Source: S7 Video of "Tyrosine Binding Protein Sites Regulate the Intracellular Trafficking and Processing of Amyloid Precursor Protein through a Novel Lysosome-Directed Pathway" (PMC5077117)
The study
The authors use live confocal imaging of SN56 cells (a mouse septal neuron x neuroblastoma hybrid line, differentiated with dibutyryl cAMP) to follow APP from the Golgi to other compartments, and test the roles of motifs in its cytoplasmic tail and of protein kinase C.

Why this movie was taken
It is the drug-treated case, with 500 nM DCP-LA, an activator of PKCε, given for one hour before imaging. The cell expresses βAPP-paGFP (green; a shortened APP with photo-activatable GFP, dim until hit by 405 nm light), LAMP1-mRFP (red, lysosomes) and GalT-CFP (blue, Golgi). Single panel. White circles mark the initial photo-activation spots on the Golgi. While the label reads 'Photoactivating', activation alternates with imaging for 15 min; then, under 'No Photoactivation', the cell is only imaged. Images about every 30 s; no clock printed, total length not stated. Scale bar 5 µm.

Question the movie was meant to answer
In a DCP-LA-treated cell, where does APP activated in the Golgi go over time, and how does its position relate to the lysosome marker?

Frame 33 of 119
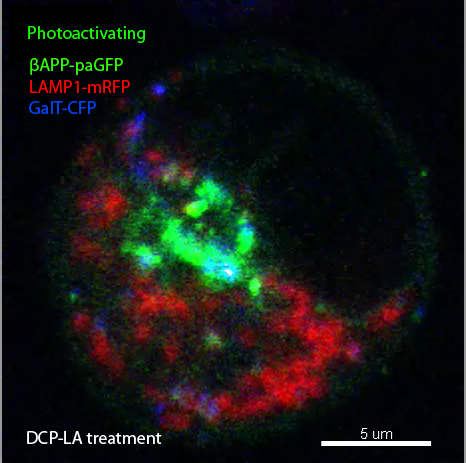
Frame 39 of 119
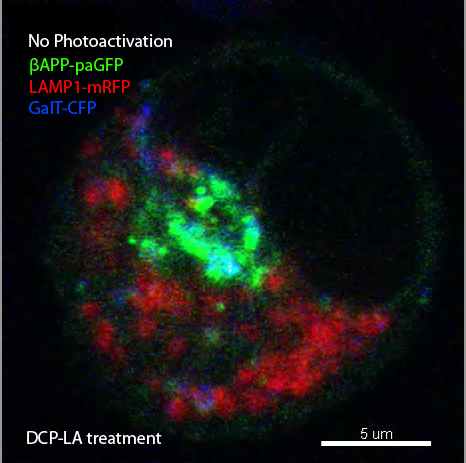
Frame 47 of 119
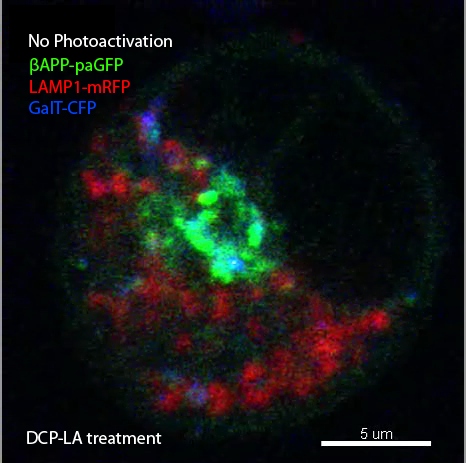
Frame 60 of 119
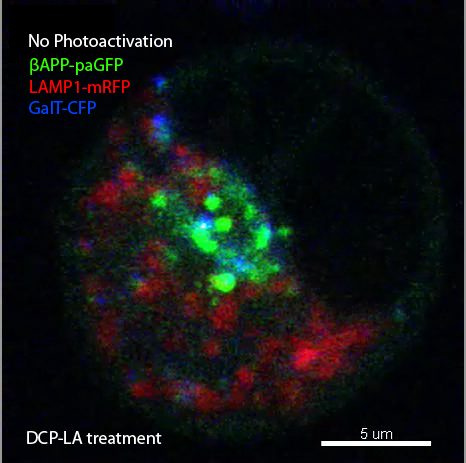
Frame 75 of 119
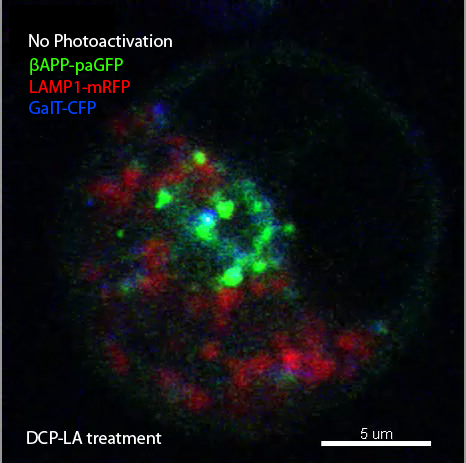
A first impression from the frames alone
Remote GalT structures, APP-poor during activation, become APP-positive during the chase. Seen: through activation the tip cluster is GalT-rich, sometimes mixed with LAMP1, with little APP (frames 14, 17, 31, 34). From about frames 44-54, after activation stops, its lower part becomes mixed APP-GalT and stays so to the end, while a GalT-rich end with little APP remains beside it. Inference: with no new photoactivation, APP may travel from the activated Golgi to a separate GalT outpost or fragment, or arrive with GalT on a detached piece. That would be a Golgi-to-Golgi route the surface/endosome/lysosome scheme leaves out. Alternatives are a new fragment entering the focal plane, slow spread along a thin connection, or broad autofluorescence exposed as LAMP1 dims.

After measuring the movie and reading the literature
Remote Golgi piece "gaining" APP: partly a focus effect
In one cell, a Golgi-marker patch far from the main Golgi seems to pick up APP after photoactivation ends, but a similar mixed patch was already there during activation and vanished in the frame where the focal plane jumped; a smaller rise remains unexplained, and the movie does not show APP moving between Golgi pieces.

Tests that would decide this (a z-stack, bleaching of a possible bridge, cells without reporter) cannot be run on these files, and one test that was run came out against a focus-only explanation. All the evidence is one patch in one cell.

The first reader saw a Golgi-marker cluster at the cell's tip turn from blue to mixed green-blue once photoactivation stopped, and suggested APP moving from the main Golgi to a separate piece. The colour change is in the pixels: tip G/B goes from about 0.1 in frames 5-33 (except 17-20) to 0.35 in frames 48-60.

The timing claim fails. In frames 17-20, during activation, a mixed green-blue patch already sits under the same GalT/LAMP1 body, with green of 31-50 above its surroundings; one frame later it is 24 (seen). At that step the red and blue patterns change abruptly in a way no sideways shift repairs (correlations 0.88 and 0.85), and a second, APP-poor GalT patch jumps from 20 to 176. Across frames 5-50 the two patches trade off (Spearman -0.80, n=46). The simplest reading is a drifting focal plane that was reset at frame 21, the second of two such jumps. The mixed patch is also returning by frame 34, before the chase label.

Focus does not explain everything. When frames are matched on the second patch's brightness (40-80), tip green is 24 early, 40 in frames 34-41 and 71 in frames 42-50; the trade-off is absent within frames 21-33, and both patches also follow time. Bleaching of the Golgi marker weakens the match. A real gain, or a different fragment, could supply the rest. Green of 20-28 in frames 1-4 and mixed-colour spots before activation show a non-APP contribution, and LAMP1 dims threefold.

Of five other movies opened, one Golgi fragment (Y709A) gains green during activation and then loses it; pieces in two others (S711A, Y743A) stay green-poor; in two I followed no remote piece. These are different constructs without the drug.

The paper uses this movie for APP-lysosome colocalization; its text and Fig 8 do not follow remote Golgi pieces. Cargo exchange between separate Golgi is known in fused cells (Pellett 2013, PMC3787390). Only APP doing so within one cell would be new.

Verdict: the change is visible; the apparent switch from APP-poor to APP-positive is probably a focal-plane effect (about 0.65); a smaller rise remains unexplained, and a Golgi-to-Golgi route is untested.

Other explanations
1. Real slow gain of activated APP by the remote patch (carriers, thin link, or return from endosomes). For: rise at matched second-patch brightness (24 to 40 to 71); S2 fragment gains green (1 of 5 movies). Against: mixed patch already visible at f17-20, step loss at f21, no carrier or bridge seen, 2 of 5 movies have APP-poor pieces. About 0.2 as main cause; may add to focus.
2. A separate mixed fragment moves into the section. For: the tip drifts about 45-50 px to the right (seeds), patch identity unproved. Against: similar place under the tip body. About 0.08.
3. Autofluorescence or bleed-through exposed as LAMP1 bleaches. For: tip green 20-28 in f1-4; other mixed-colour spots in f1. Against: about a third of the chase value (53-89). About 0.05 alone; a likely contributor.
4. Stray 405 nm or imaging-light activation. Against: the second GalT patch stays at G/B about 0.11-0.26 in f5-41 in nearly every frame where it is bright. About 0.02.

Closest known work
Nearest opened: PMC3787390 (Pellett 2013). Same: small membrane cargo and Golgi enzymes move between separate Golgi, so a Golgi-to-Golgi route is known in principle. Differs: fused HeLa cells, COPI carriers, other cargo. Left as new, if real: nascent APP reaching a detached Golgi piece in one unfused cell; untested here.
PMC4237969 (Tam 2014, opened): same photoactivation method in SN56 cells, Golgi-to-lysosome APP, z-stack used as activation control; passages read do not report transfer to a separate Golgi piece.
PMC8205063 (abstract only): APP resides in and affects dendritic Golgi outposts in Drosophila; no photoactivation transfer.

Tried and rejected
Automatic blue-peak tracking hopped between the two GalT patches; replaced by hand seeds. Whole-cell red correlation as a reference plane: detects the f5 and f21 jumps but decays with time, so it cannot show that f44+ shares the f19-20 plane. Focus as the sole cause: tested by matching on the second patch and not upheld for the full size of the rise. Autofluorescence alone: too small. Imaging-light activation: second patch stays green-poor. Not possible from the files: z-stack, bridge bleaching, reporter-free cells, raw unsaturated channels. Searches found no APP Golgi-to-Golgi photoactivation study.

